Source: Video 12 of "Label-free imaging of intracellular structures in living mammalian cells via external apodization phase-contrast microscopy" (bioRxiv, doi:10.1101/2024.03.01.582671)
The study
The authors use external apodization phase-contrast (ExAPC) microscopy, a label-free method designed to reduce halo artifacts, to film structures inside living mammalian cells, including condensates, lipid droplets and mitochondria.

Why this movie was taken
It belongs to the part on mitochondrial shape. Live human hepatocellular carcinoma Hep3B cells are filmed at 37°C with a 100x oil objective. FCCP, an uncoupler of oxidative phosphorylation, is added at 40 µM at frame 301 of the original acquisition, about 5 min on the printed clock; earlier frames are the untreated baseline. There is one greyscale panel and no stain or fluorescent marker: contrast comes from phase shifts of light, so any structure whose refractive index differs from its surroundings can appear, not only mitochondria. No structure is labelled in the frames. Images were taken every 1 s; the clock (h:mm:ss.ms) runs from 0 to 14:59.279. The file may contain repeated frames, so use the clock for timing. Scale bar 2.5 µm.

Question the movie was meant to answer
Does the shape of individual mitochondria differ before and after FCCP is added, and if so how, how soon, and how uniformly?

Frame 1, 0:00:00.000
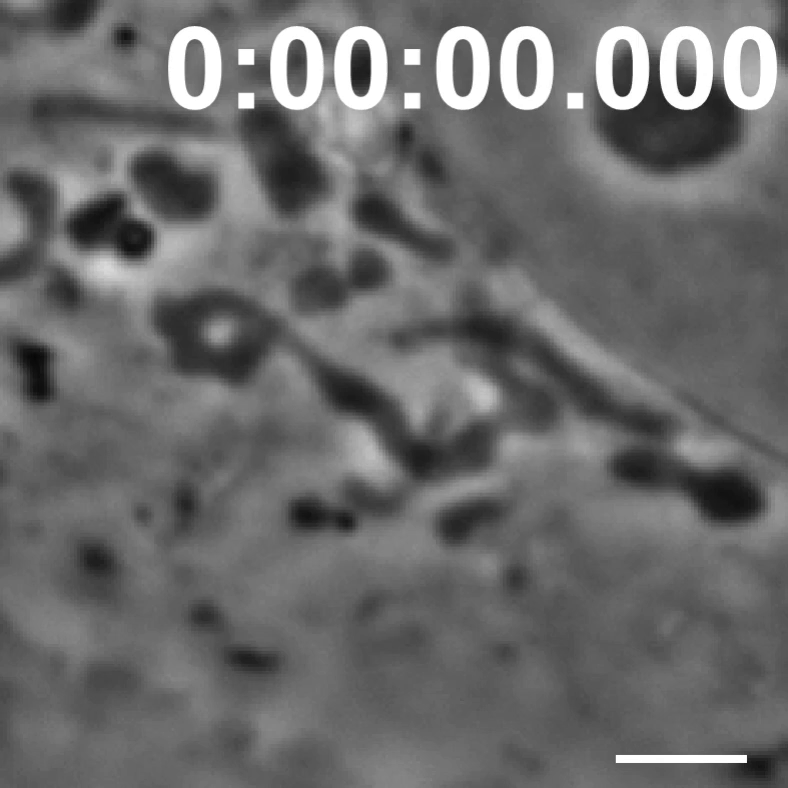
These Hep3B mitochondria are in their untreated state, and their shapes already vary. A mitochondrion normally pumps protons out across its inner membrane and uses the resulting voltage to make ATP, while fusion, fission, motor pulling and osmotic balance set its outline. FCCP will carry protons back across that membrane and collapse the voltage. In other cells this can activate the protease OMA1, which cleaves OPA1 and blocks inner-membrane fusion, and tubules then fragment or round up into spheres and rings, usually over minutes.

The field is a strip of cytoplasm beside what is probably the nucleus, bounded by the thin diagonal edge and containing a large dense body that is likely a nucleolus. Protein-rich mitochondria retard light and appear as dense threads and rods, most clearly the long ones running along the nuclear border. Near them lie stubby, bean-shaped and rounded bodies, probably also mitochondria, and a ring about 2 µm across that seems continuous with a beaded tubule. The ring could be a looped or cup-shaped mitochondrion, or a tubule end overlapping one. The small, very dense round granules are more likely lipid droplets or lysosomes.

Because rings and rounded forms exist before FCCP, only changes followed in individual mitochondria can be linked to uncoupling.

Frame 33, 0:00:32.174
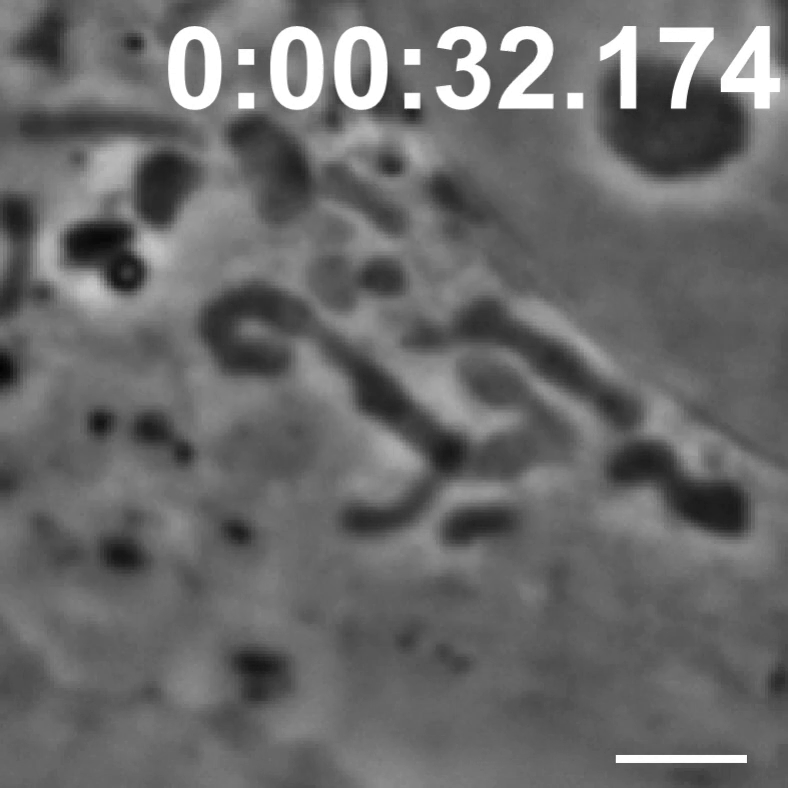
The untreated mitochondria are remodelling within seconds, well before FCCP. The ring stays closed through about 20 s, then opens by 28 s on the side facing its own shaft, leaving a hook still continuous with the tubule. This favours the earlier looped-tubule reading over a cup: a mitochondrial end was probably curled against its shaft and has now slipped free. Fission of a truly fused ring, or a tip tilting through the focal plane, could look similar. Pull from motors or the cytoskeleton, or elastic recoil of the bent tubule, could drive it.

The shaft also becomes straighter, and a curved arm at its far end grows clearer and now seems to join it, though fusion cannot be told from the arm moving into focus. The bean-shaped body near the dense granules turns and looks narrower, so its outline depends partly on orientation. The small dense granules shift faster than the mitochondria, consistent with vesicles or droplets carried by motors or jostled by the cytoplasm.

Ring-to-hook changes therefore belong to the baseline.

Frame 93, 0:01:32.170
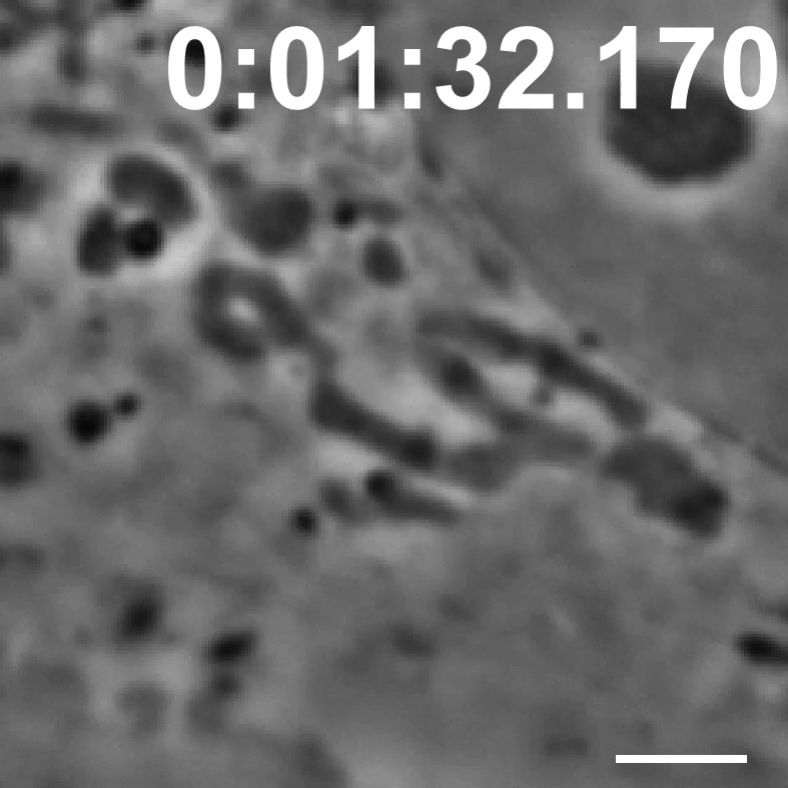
The looped mitochondrion curls up again before any FCCP arrives. Its hook tightens gradually, and by about 1:22 the free end lies close against its own shaft, leaving a small lumen. This reversal supports a flexible tubule bending back on itself over a fused ring that had been cut, though contact cannot be told from membrane fusion.

The shaft keeps its form until about 1:22, then by 1:32 shows a thin, faint neck below the loop, and the curved arm no longer meets its far end. Arm and shaft had looked continuous for about 70 s, so the joint may have been cut by fission, or it may have been a contact that pulled apart; a dense granule arriving at the junction hides the moment of parting. The neck could be a constriction, stretching or a local tilt out of focus.

The long bean-shaped body becomes compact and rounded within roughly 20 s, by shortening or turning end-on. Its neighbour curves around a dense granule, probably a lipid droplet or lysosome, as the two come together; a functional contact is possible but unproven.

Rounding, ring closure and apparent separation thus all occur without uncoupling.

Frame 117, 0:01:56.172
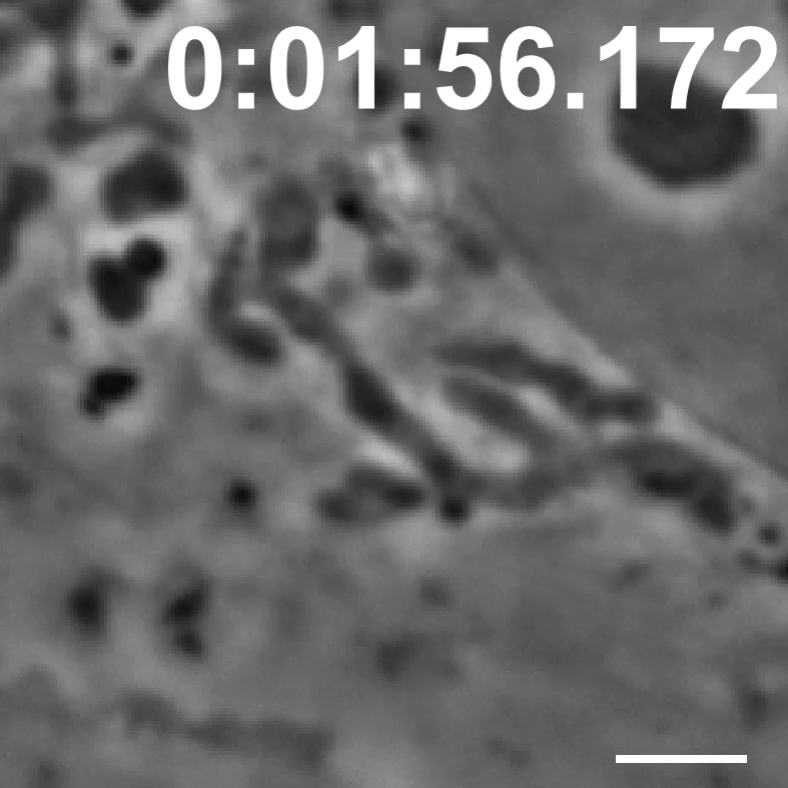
The untreated mitochondria keep bending, touching and parting, and one may now be dividing. The looped mitochondrion uncurls again into a hook. The thin neck below it stays continuous and is thicker by about 1:52, so it was not a committed fission site; brief stretching or tilt explains it better. Between 1:52 and 1:56 the bend of the hook sharpens abruptly into a thin tip, and a pale gap appears between the hook and the shaft. Motor pulling on the bend, a fold leaving focus, or fission could each do this; only lasting independent motion would favour fission.

The shaft exchanges partners. The curved arm that left it stays below as a separate short body, while from about 1:36 the shaft's far end joins a different limb on its nuclear side, making a smooth U by 1:52. That limb had been faint nearby since the start, so contact, fusion or a bend rising into focus could each explain the join.

Near the granules, a bean-shaped mitochondrion seems to merge at about 1:40 with a lower elongated body, then parts from it by 1:48. The lower body has been paired with the round granule since the start and is usually much denser than the mitochondria, so it is more likely a second droplet or lysosome. The pair was briefly touching the mitochondrion, not splitting from it.

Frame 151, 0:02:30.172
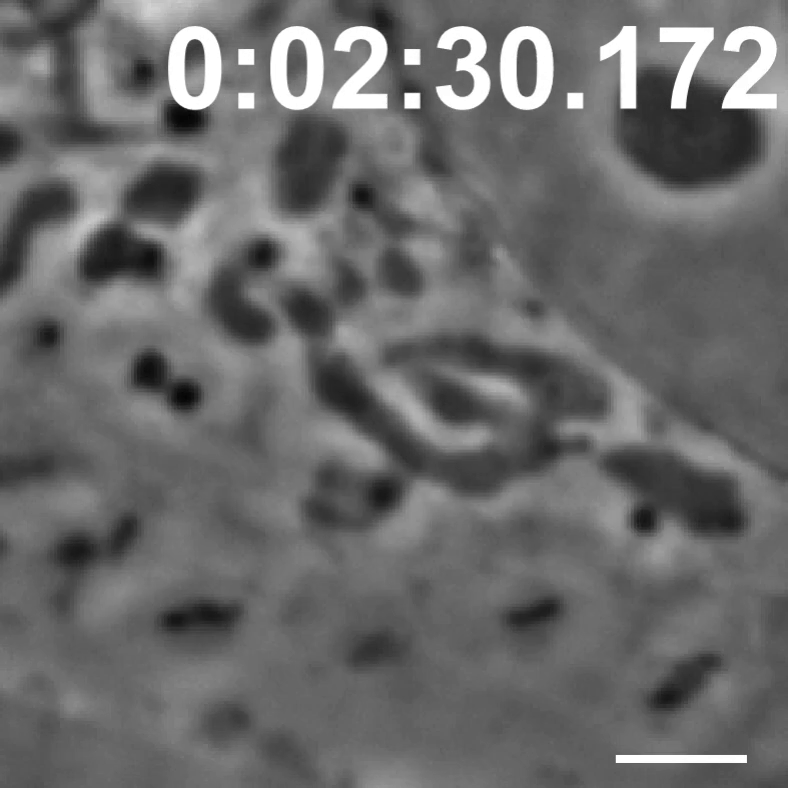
The looped mitochondrion reconnects and then appears to come apart, still about 2.5 minutes before FCCP. The pale gap seen at 1:56 persists to about 2:08, but by 2:12–2:20 hook and shaft form a continuous arch again, so that gap was probably a fold out of focus, or a fission quickly reversed by fusion. The thin hook tip was probably partly a passing dense granule, which separates by 2:08.

The arch curls almost closed by 2:24, then a gap reopens within six seconds, leaving a hook, a short rounded segment and the long shaft. A dense granule reaches the top of the arch over the same seconds and sits beside the gap, so its halo could hide a thin bridge. The neck between segment and shaft has thinned since about 2:08 and is now barely visible, so my earlier dismissal of it as a fission site was too firm. Drp1-driven division is possible, but so is a thin bridge tilting out of focus.

The shaft's U with its new limb persists, favouring stable attachment or fusion over brief contact. The short body below it, the former curved arm, already encloses a pale centre by about 2:00, and a dense granule then covers part of it at 2:20–2:30. Ring-like profiles again arise without uncoupling.

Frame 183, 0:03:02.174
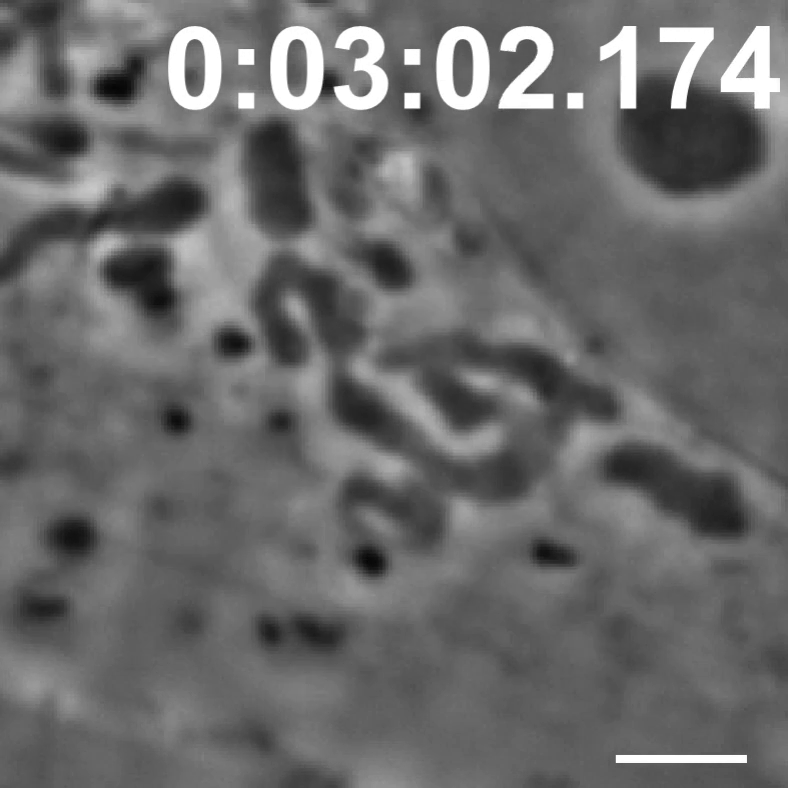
The looped mitochondrion probably did not divide: about two minutes before FCCP, its hook and short segment again form one arch. They touch by 2:40 and are continuous over the top by 2:46, and they stay so through 3:02 while the arch narrows. The thin neck to the shaft also lasts. This weakens the fission reading at 2:30 and favours an arch top that had left focus, although rapid re-fusion remains possible.

Near it, a long tubule and a compact mitochondrion align end to end. The compact one tapers toward the tubule, and by 3:02 a thin bridge seems to join them. Tethering or early fusion could do this, but a fine dense strand crosses the junction, so overlap is not excluded.

The pale-centred body loses its dense granule by 2:36, so that attachment was temporary, and it ends as a hook. The upper oval mitochondrion narrows, by stretching or turning. The shaft's U persists, supporting durable attachment.

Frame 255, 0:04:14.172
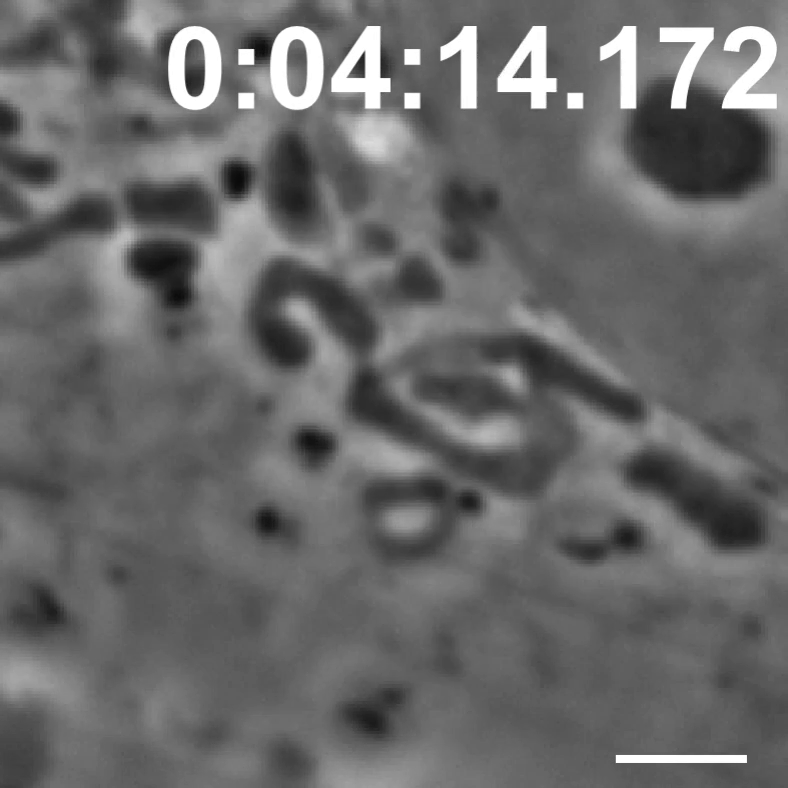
A stable ring now forms from an untreated mitochondrion, still about 45 s before FCCP. The small hook below the shaft closes between 3:02 and 3:14 and remains ring-shaped through 4:14, its upper side thicker than its lower rim. Its tips may have met or fused, but a cup-shaped mitochondrion seen face-on would look the same. FCCP therefore cannot be credited with rings as such, only with more of them or faster formation.

The long tubule and compact mitochondrion part instead of merging: a pale gap is clear by 3:50, and narrow but present at 4:14. The bridge at 3:02 was thus probably tethering or overlap, or a brief fusion.

The looped mitochondrion's arch widens into an open hook with its thin neck intact, further weakening the division reading. The mitochondrion beside the nuclear border looks split at 3:38 but is whole by 3:50, more likely from tilt or an overlying granule than from fission and refusion. The shaft's U persists.

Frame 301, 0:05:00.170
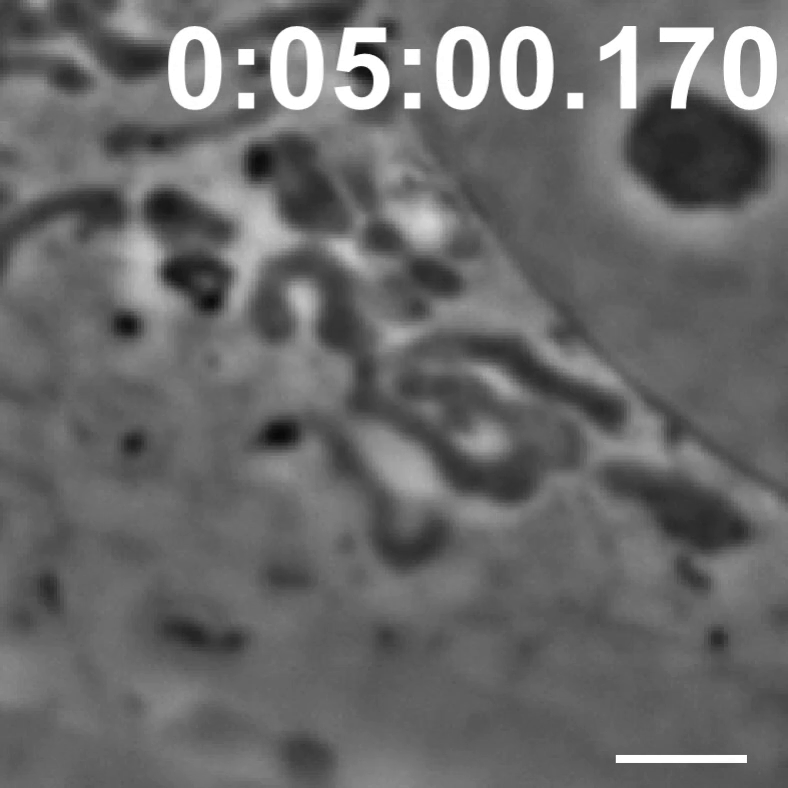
The last untreated minute shows that the "stable" ring was a curled tubule. It is still closed at 4:18, and by about 4:24–4:26 its upper side has gone. By 4:36 the same mitochondrion stretches up and away from its curved end as a thin strand, leaving a hook there. My earlier cup alternative now looks unlikely. Motor pulling or release of a bent tubule could straighten it this fast; a dense granule lies at the strand's far end by 5:00, though it need not be attached.

The long tubule meets the compact mitochondrion again from about 4:28 to 4:46, then parts by 4:52, consistent with another transient contact, brief fusion or overlap. The looped mitochondrion relaxes into an open arch, its neck still joined to the shaft, further against division. The dense pair beside the compact mitochondrion gains a bright centre from about 4:40. These bodies are far denser than the mitochondria and move as a unit, so this is probably a change of focus on high-index droplets or lysosomes rather than another mitochondrial ring.

FCCP is due about now, so these shapes form the reference; none can be attributed to uncoupling.

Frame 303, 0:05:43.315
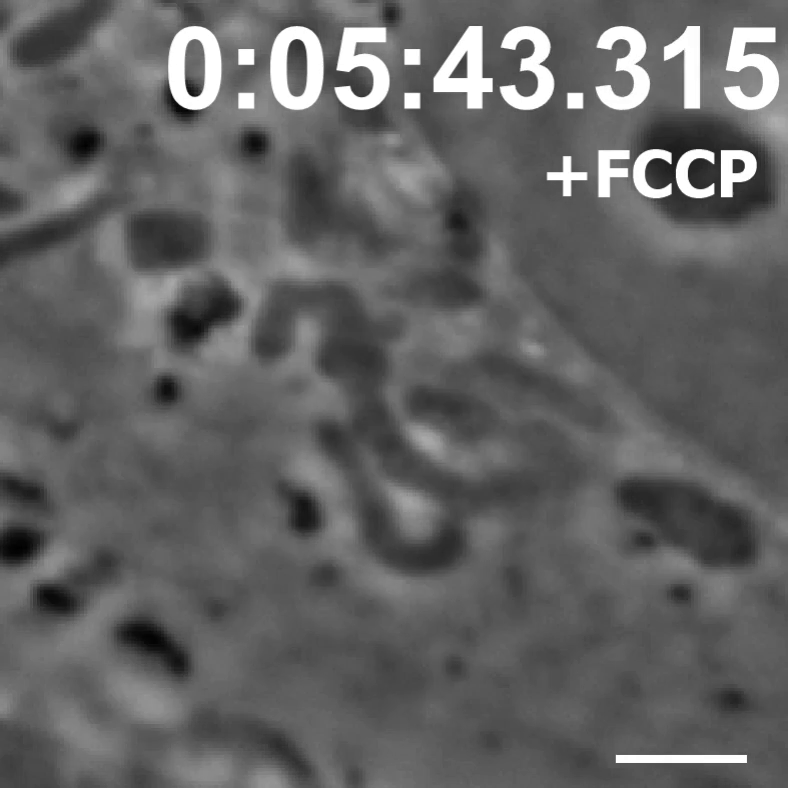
FCCP goes in during a gap in filming between 5:00 and 5:43, so the mitochondria have had at most about 43 s of it, and they have not fragmented into spheres. The looped mitochondrion keeps its arch and its link to the shaft. Its neck is thicker, though a rounded bulge now sits just above it, and the lower hook remains a tubule with a broader, deeper curve. What happened to them in between was not recorded.

Some mitochondria may be starting to swell. The compact one is blockier and paler, the one at the lower nuclear border is broader and smoother, and the arch is paler while many granules stay very dense. Water entering the matrix would dilute its protein and do this, but the voltage loss itself is invisible here.

Focus and position also changed around drug addition: the nuclear edge and its adjacent tubule fade and the nucleolus shifts. Fading of the shaft's U therefore cannot be called fission, and turning could explain the wider outlines. The long tubule has separated further from the compact mitochondrion, which resembles baseline movement.

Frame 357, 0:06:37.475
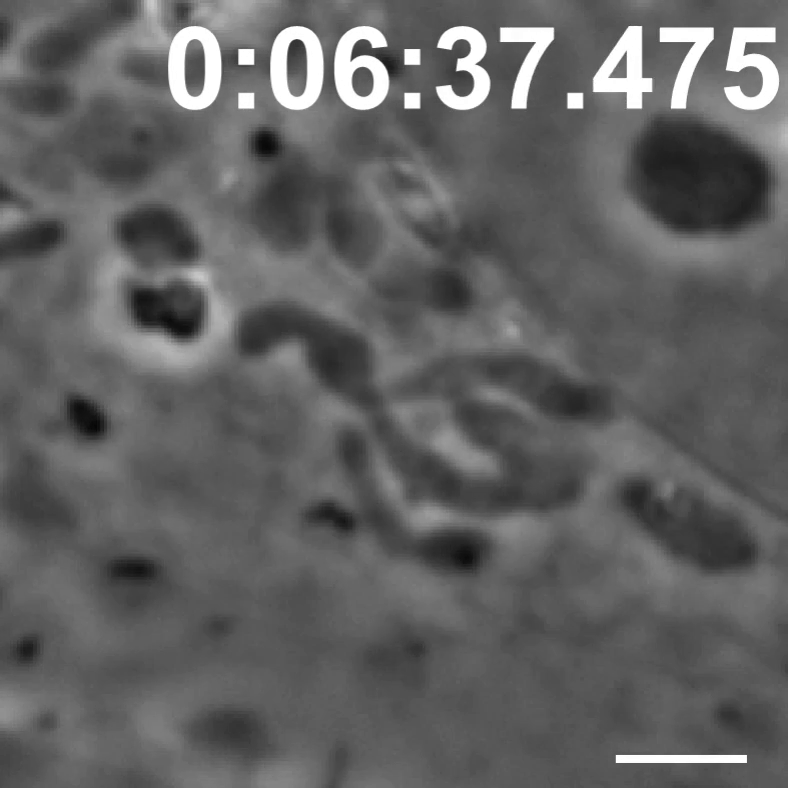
About 1.5 minutes into FCCP at most, the mitochondria are still mostly tubular, and their changes are uneven. The looped mitochondrion opens its arch into a shallow bend, mostly after 6:19, while its bulge merges into a thick segment that tapers to the old thin neck. It looks unbroken, although another tubule meets or crosses it there. The lower hook uncurls by about 6:19 into a shallow L ending beside a dense granule. Both are straightening, as at baseline, rather than curling into rings.

The shaft's U is clear again within seconds of the restart, so its fading was focus. The compact mitochondrion and the arch also look dense again, which weakens my earlier swelling reading.

The compact mitochondrion goes from blocky to rounded by about 6:09, then looks notched by 6:37 beside the granule cluster; turning could explain both. The long tubule's visible end recedes from it. Near the upper nuclear border, two broad ovals stand side by side by 6:37. They are not simply halves of one body newly split: the second lies beside the first as a slender limb from about 5:51, seems to arch over and touch it at 6:13–6:17, then separates and looks broader. Contact, a bent mitochondrion parting, or early rounding could do this, and a focal jump at 6:34 adds to the apparent widening.

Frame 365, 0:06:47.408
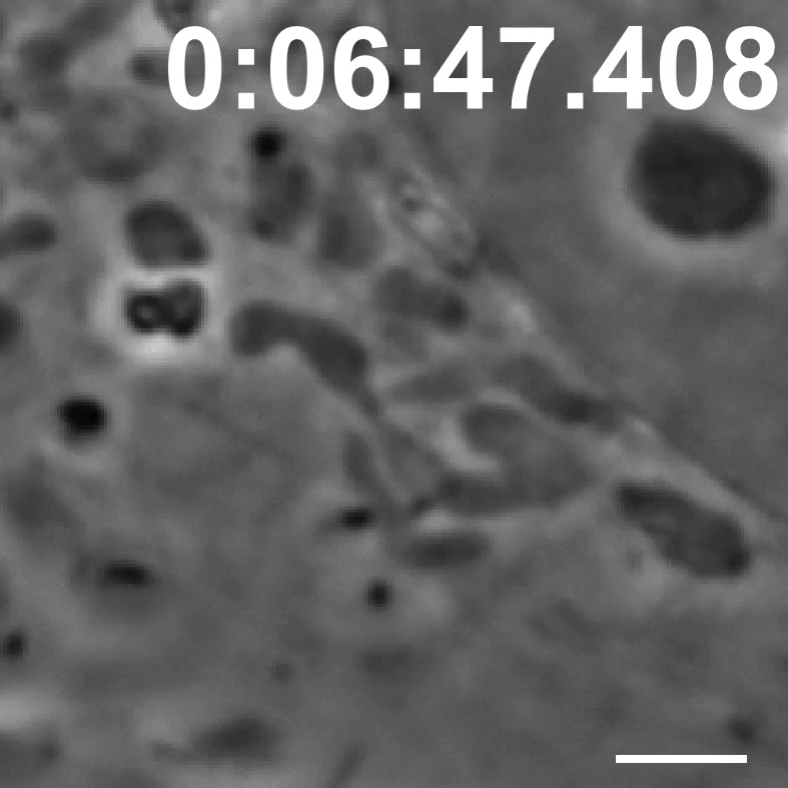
About 1 min 45 s into FCCP at most, the mitochondria still have not collapsed into spheres, but several tubules are losing visible continuity. The looped mitochondrion keeps its shallow arch and thin neck, yet its shaft pales below the neck, and a fine strand appears by 6:44 between the U's limb and the corner of the lower L-shaped mitochondrion. The L loses its dense end granule by 6:44, so that contact was temporary; by 6:47 its foot is a spindle only faintly linked to the upright. The tubule near the nuclear border likewise gains a faint pale interruption. Fission or stretching could thin these tubules, but a focal change is the likelier cause: at about 6:44.5 the plane slips and nearly every mitochondrion, with the granules, fades together before returning.

The compact mitochondrion loses its notch and becomes a smooth barrel, so the notch was not progressive constriction. The two ovals persist, but the left one narrows and darkens, which argues against steady swelling there.

